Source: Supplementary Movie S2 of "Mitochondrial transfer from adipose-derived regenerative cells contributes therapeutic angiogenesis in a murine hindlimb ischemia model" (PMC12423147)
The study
The authors work with adipose-derived regenerative cells (ADRCs), a mesenchymal stem cell population from mouse inguinal fat, used as a cell therapy for ischaemic limbs. They study how ADRCs interact with endothelial cells and macrophages, in a mouse hindlimb ischaemia model and in co-culture.

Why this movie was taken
It is part of the live imaging of ADRCs in direct co-culture with mouse peritoneal macrophages (ADRC to macrophage ratio 1:10). Before mixing, ADRC mitochondria were labelled with MitoTracker Red and macrophage mitochondria with MitoTracker Green; overlap of the two appears yellow or orange. Both are dyes, not genetic markers. The co-culture was kept in hypoxia (less than 0.1% oxygen) for 12 h, then filmed live on a spinning-disk confocal microscope with a stage-top incubator. Single panel, 60x oil objective, one image every 5 min; the printed clock runs from about 0 to 4 h. Scale bar 20 µm. Individual cells are not labelled by type in the frames.

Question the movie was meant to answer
Where are the red-labelled and green-labelled mitochondria in the co-culture, and how does their distribution behave over time?

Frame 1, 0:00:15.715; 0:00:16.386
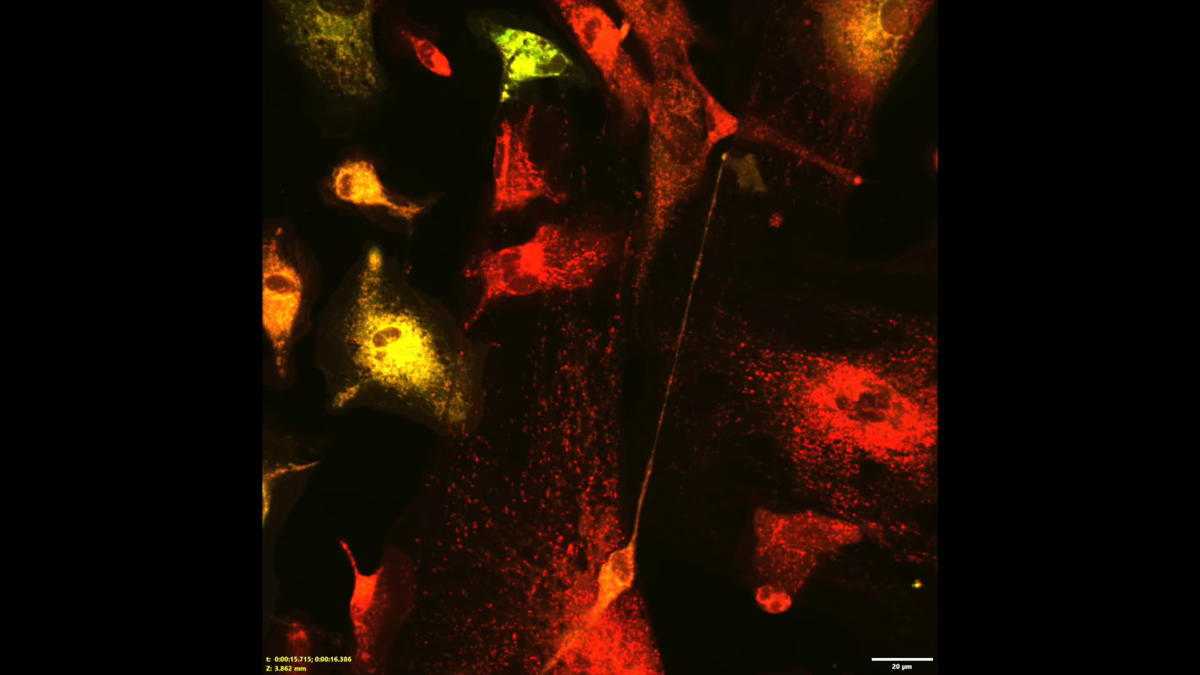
This co-culture pairs ADRCs, stromal cells that can support stressed neighbours, with macrophages, which engulf material and remodel ischaemic tissue. Mitochondria normally move along microtubules and divide and fuse within a cell; in other systems, stromal cells also hand them over through tunnelling nanotubes or vesicles that neighbours take up. Labelling each population's mitochondria before mixing lets the movie probe such exchange after 12 h of near-anoxia.

Mixing of the labels is already advanced. The broad, spread cells, probably ADRCs, hold mostly MitoTracker Red in separate puncta, dense around the nucleus and sparse toward the periphery, consistent with a fragmented network. Several compact or spindle-shaped cells, probably macrophages, carry both dyes around their nuclei, and only one cell near the top is clearly dominated by MitoTracker Green. Other small cells are mainly MitoTracker Red, so dye alone cannot assign identity. One spindle cell extends a straight, very thin process, roughly 130 µm long and positive for both dyes, toward a cell cluster. It could be a nanotube or a trailing retraction fibre; its far contact is unresolved.

Double labelling may reflect transferred mitochondria, engulfed debris or leaked dye, and overlying cells could also mimic it. A single frame cannot separate these.

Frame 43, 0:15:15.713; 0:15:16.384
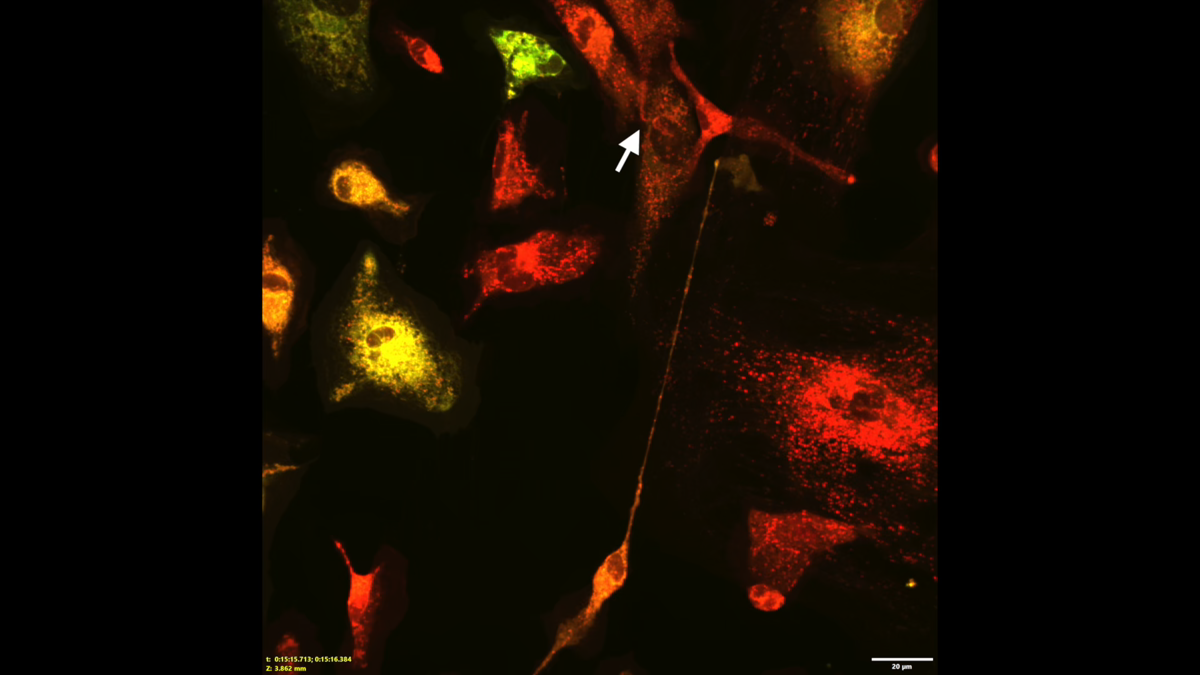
The large ADRC-like cell beneath the spindle cell loses its hold on the substrate and pulls out of view, taking its MitoTracker Red mitochondria with it. Its far edge draws back modestly by 5 min; by 10 min the cell has collapsed into tapering strands with puncta strung along them, and by 15 min the area is empty, a retreat of over 100 µm. This speed suggests actomyosin tension recoiling as adhesions fail, rather than migration. Hypoxic injury, reoxygenation or light stress could be the trigger, and its fate is unknown. A striped rod at 10 min is probably moving debris caught between channel exposures, not exchange.

The spindle cell keeps its long process and both dyes, so its double label was not simply an overlap with the departed cell. The added arrow marks close contact between a MitoTracker Red-rich cell and a weakly double-labelled one, where a thin strand is now clearer, but no mitochondrion is seen crossing.

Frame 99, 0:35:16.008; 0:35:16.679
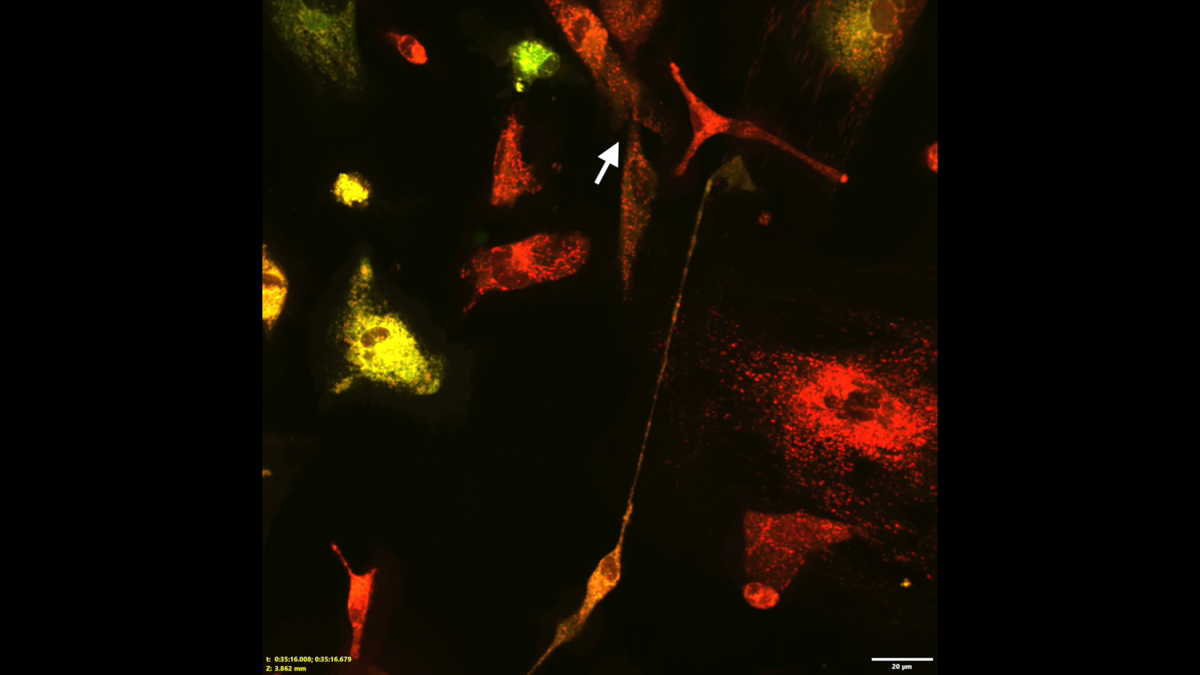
The arrowed pair is pulling apart into a narrow junction. Between 20 and 25 min the weakly double-labelled cell detaches from the branched MitoTracker Red cell beside it, baring that cell's third arm, and contracts from a broad sheet into a spindle. Its tapered end still meets the MitoTracker Red-rich cell at 35 min. Such a thinned contact could become a membrane bridge, or just be the last adhesion to fail. Puncta of both dyes lie in the spindle, but none can be followed across, and 5 min sampling could miss a crossing.

Retraction is spreading. A compact double-labelled cell draws in its tail and rounds up by 35 min; its shift toward yellow could reflect packed, saturated signal or unequal dye loss rather than transfer. The MitoTracker Green-dominated cell also rounds, probably from shared stress or ordinary macrophage motility.

The long process now bends into the faint triangular patch, which may be its own flattened tip rather than a separate cell.

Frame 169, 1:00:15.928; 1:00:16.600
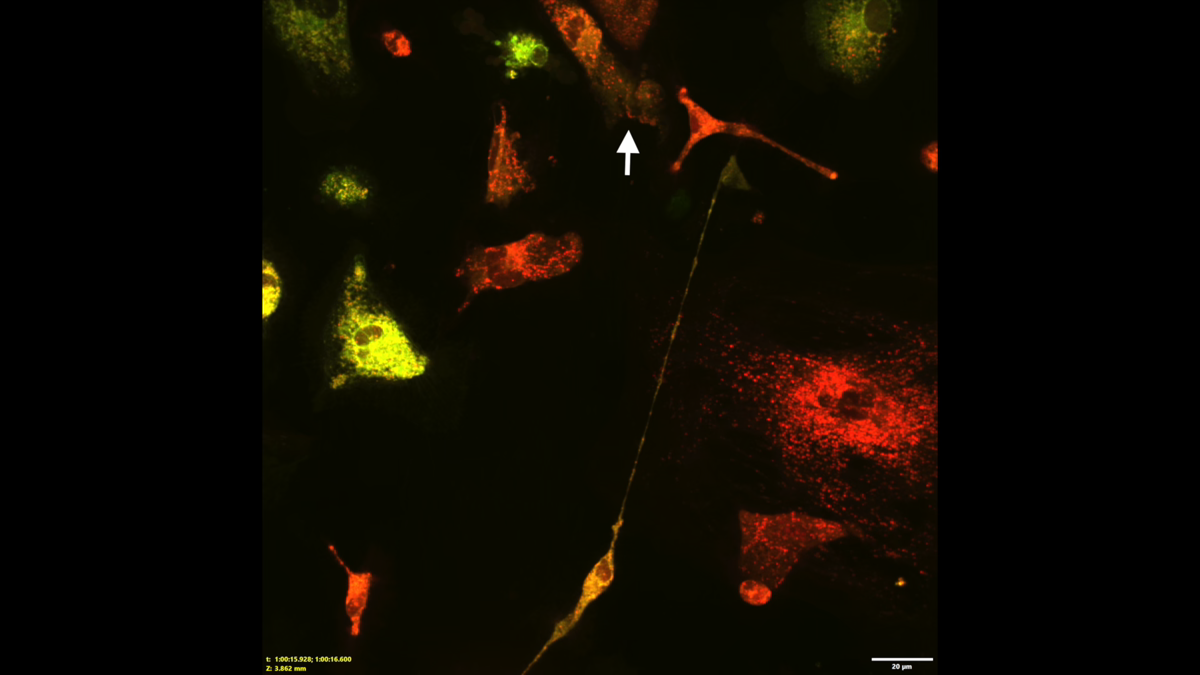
The arrowed junction gives way as its lower cell loses grip. The spindle hardly changes until 40 min, trails only a thin strand to its MitoTracker Red-rich partner at 45 min, and is a compact body at 50 min, with two small beads left where the strand had been. By 55 min it is gone, and a rounded, weakly double-labelled body about 10 µm across sits against the partner's lower end, still there at 60 min. In the same five minutes a third, MitoTracker Red-rich cell, whose pointed end had lain across this junction, draws back by some 15-20 µm. The spindle probably recoiled along its last attachment to one of these two cells and rounded up there, but it could have floated off while a neighbour blebbed. Neither fusion nor uptake is resolved, so this is contact, not proven mitochondrial transfer.

Near the double-labelled cell in the top corner, streaked MitoTracker Red mitochondria vanish by 40 min, probably as an overlapping spread cell retracts; part of that corner's mixed signal was therefore overlap. The compact yellow cell dims and turns greener, suggesting uneven dye loss or a focus change.

The long process pulls straight by 40 min while its triangular tip stays put, consistent with an anchored tether under tension.

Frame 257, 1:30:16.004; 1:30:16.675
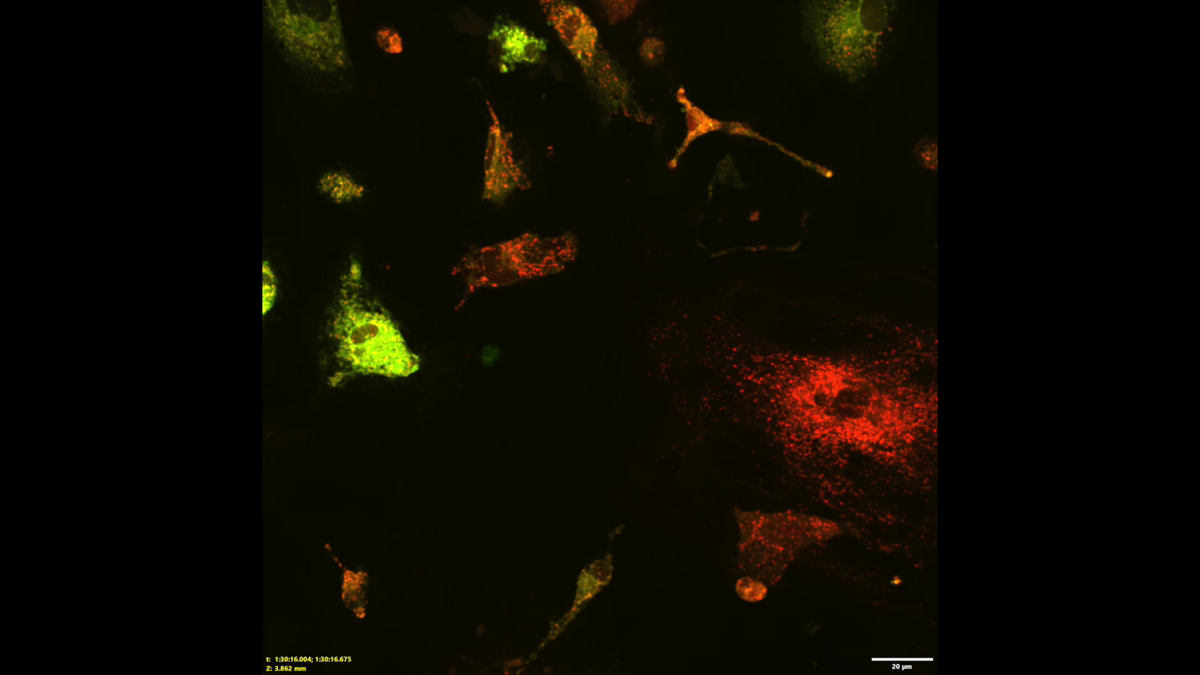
The long process snaps, ruling it out as a lasting route between these cells. It thins and dims until 1:15; at 1:20 it has parted close to the spindle cell, and by 1:25 also just below the triangular tip, so a middle length hangs free of both ends. That length is slack at 1:25 and curved by 1:30, while the spindle body and the tip each keep their place and a short stub. Both ends therefore have their own adhesions, and tension or membrane damage probably broke the thread. No delivery of mitochondria is seen.

The spindle cell had already begun losing MitoTracker Red. As the thread breaks it loses about a third of its remaining signal in both dyes within ten minutes, its tail beads, and signal spreads across its nuclear region, which suggests membrane injury. In several MitoTracker Red-rich cells Green signal rises outright as Red falls, by about 40% in one triangular cell. Fading of Red alone would not do that; Red dye leaving depolarised mitochondria and no longer quenching Green, or rising autofluorescence, could. The large ADRC-like cell shifts far less. A colour shift here is not evidence of transfer.

Mitochondria in the compact yellow cell and the double-labelled cell in the top-right corner barely move over the half hour, so these cells may already be failing. The rounded body beside the formerly arrowed partner moves about 15 µm away, so it was neither fused nor engulfed. The MitoTracker Green-dominated cell gains more blebs.

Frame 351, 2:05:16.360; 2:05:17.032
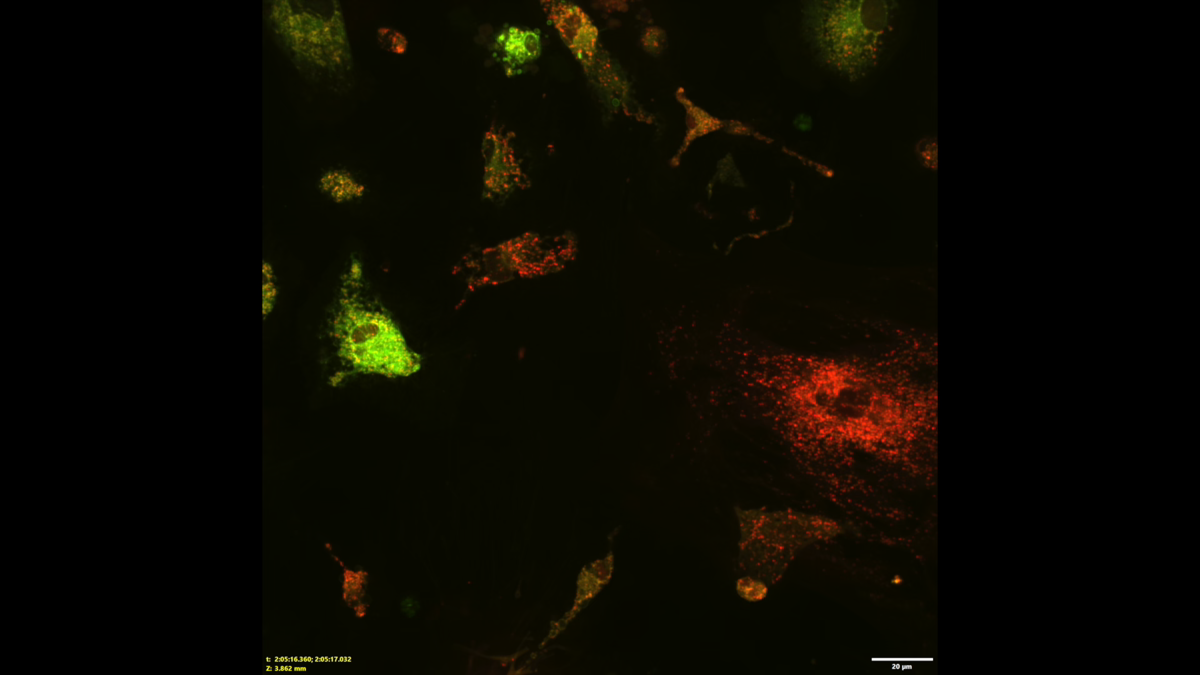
Three more cells fail. The broad MitoTracker Red-rich cell with a branching mitochondrial network (the network cell) loses much of its diffuse signal by 1:40, and its puncta then hold still. The double-labelled triangular cell above it holds its shape to 1:55; its nucleus swells outward at 2:00, and by 2:05 it has lost its tail and most of its diffuse signal, leaving separate puncta in a shrunken body. In the same ten minutes the three-armed branched cell dims and its long arm becomes beaded and interrupted, although its tips stay anchored. Losing the diffuse signal while mitochondria remain suggests membrane rupture and leakage of dye-stained cytoplasm; contraction alone would concentrate it. Neighbours stay sharp, so a focus shift is unlikely, but no death marker is present.

The MitoTracker Green-dominated cell keeps reshaping its blebs around a rimmed, rounded nucleus and is more compact by 2:05. The cell at the left edge gradually loses MitoTracker Green, so the earlier red-to-green drift does not apply everywhere.

A small MitoTracker Red fragment comes into view at 1:50 and moves about 15 µm toward the network cell by 2:05. At the lower edge, where the broad ADRC-like cell withdrew, curved processes and a beaded strand now reach in among faint parallel fibres, perhaps that cell extending again along its old retraction fibres. The snapped process changes shape without reattaching. The large ADRC-like cell keeps its perinuclear mitochondria; no mitochondrion is seen moving between cells.

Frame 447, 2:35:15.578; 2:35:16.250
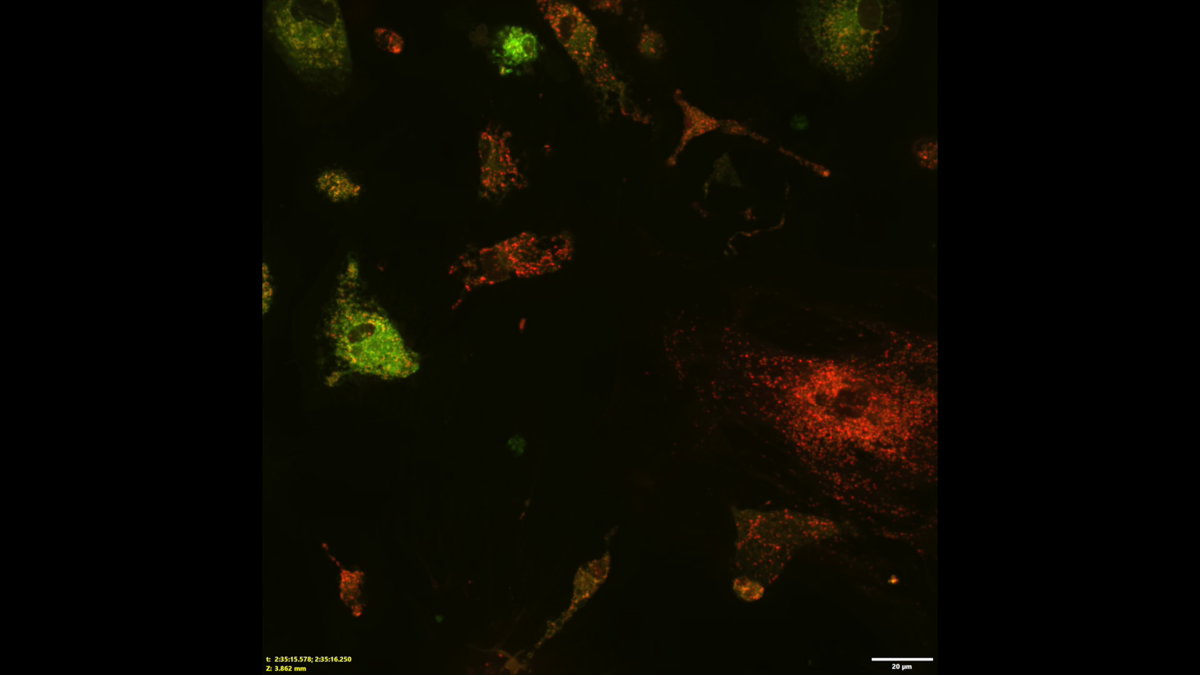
Most cells now hold their outlines, while several double-labelled ones steadily lose MitoTracker Green. The triangular cell near the left edge dims throughout the half hour, so its MitoTracker Red puncta stand out more. The elongated cell at the top and the triangular cell that failed by 2:05 also look redder. Falling Green signal unmasks Red already present, so this is not new transfer; bleaching or dye leakage could explain it. This reverses the earlier green drift in some cells.

Mitochondria have stopped rearranging in most of the field. The network cell, the three-armed cell, the spindle cell and several double-labelled cells keep almost the same puncta pattern for 30 min; the failed triangular cell settles into one after its last changes. The large ADRC-like cell's peripheral mitochondria keep moving meanwhile, so the stillness belongs to the cells and fits ATP loss or death, without a death marker to confirm it.

A free MitoTracker Red fragment, about 4 µm long, creeps roughly 9 µm toward the network cell, slowing as it goes. A MitoTracker Green-positive body some 6 µm across, seen from 2:20, moves about 18 µm the same way by 2:35, probably a small crawling leukocyte. Between the faint fibres below, a pair of MitoTracker Red beads climbs about 25 µm from the lower edge at up to roughly 1 µm/min, consistent with mitochondria carried in a thin process growing into the emptied area.

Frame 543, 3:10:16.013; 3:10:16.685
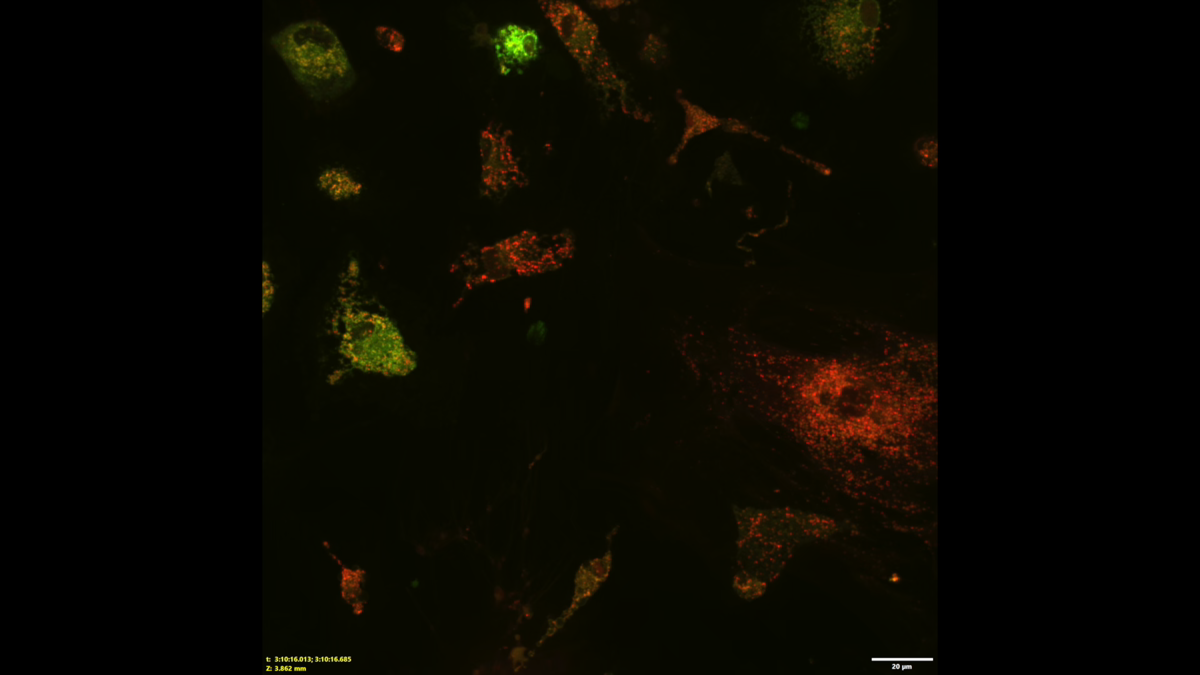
The triangular double-labelled cell near the left edge deteriorates abruptly. Between 2:50 and 2:55 its cytoplasm pulls away beside the nucleus, the nucleus loses its smooth outline, and puncta stay strung along the old margin. MitoTracker Green over the nucleus stays at about half the cytoplasmic level, so dye has not yet visibly flooded it; with mitochondria already nearly still, this looks like collapse of a failing cell rather than movement. The double-labelled cell in the top-left corner draws in to a smooth oval, while the failed triangular cell and the network cell keep their puncta fixed, strengthening the case that both are dead.

The large ADRC-like cell survives, but its far margin draws in by roughly 4-5 µm. From the lower edge the thin process carries its MitoTracker Red beads another 18 µm or so, slowing, and side strands with puncta arch across the area the broad ADRC-like cell had left. This is probably a cell feeling its way along retraction fibres, either the one that withdrew or a newcomer.

A MitoTracker Green-positive body travels about 35 µm toward the network cell, half of it in the last 5 min; the free MitoTracker Red fragment moves about 6 µm the same way. Uneven, directed travel fits crawling better than drift for the Green body. Neither reaches the cell, so uptake is not shown.

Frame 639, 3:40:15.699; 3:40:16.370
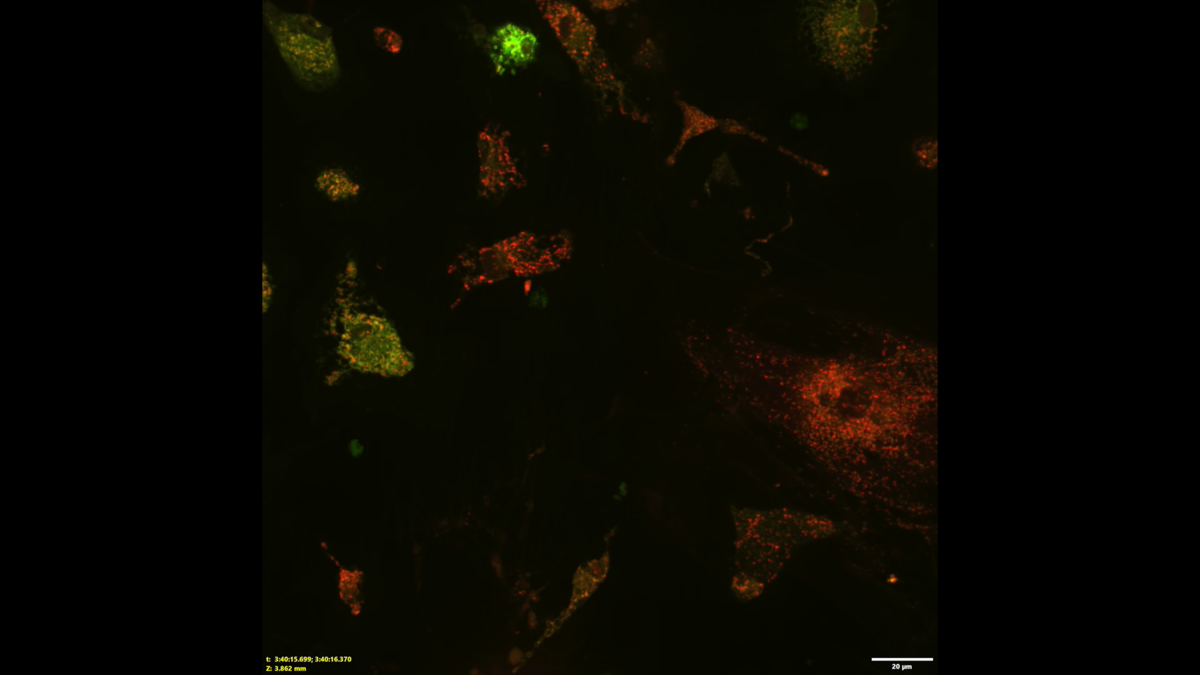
The double-labelled cell in the top-left corner is alive: its earlier rounding was reversible, not a step toward detachment. It contracts to a near-round body by 3:25, then re-elongates toward the corner from 3:30, its trailing end following by about 4-5 µm. That cycle needs working actomyosin, adhesions and ATP, and fits macrophage-like crawling, though its type is unmarked.

The MitoTracker Green-positive body covers about 10 µm by 3:15, then stays beside the dead network cell, its outline shifting. Stopping there argues against simple drift and suggests a small motile cell probing or adhering to remains. The free MitoTracker Red fragment advances about 6 µm, half of it in the last 5 min, and now abuts the dead cell. Something may be pulling it, but contact is not uptake. Other Green-positive bodies come and go between frames.

The dead cells' puncta stay fixed. In the triangular cell near the left edge, cytoplasmic Green haze fades while the nuclear level holds, so the two draw closer, consistent with dye leaking and evening out. The strands from the lower edge stop advancing and thicken into clumps with MitoTracker Red puncta, so that cell has not re-spread. The large ADRC-like cell keeps its perinuclear mitochondria; no transfer is visible.

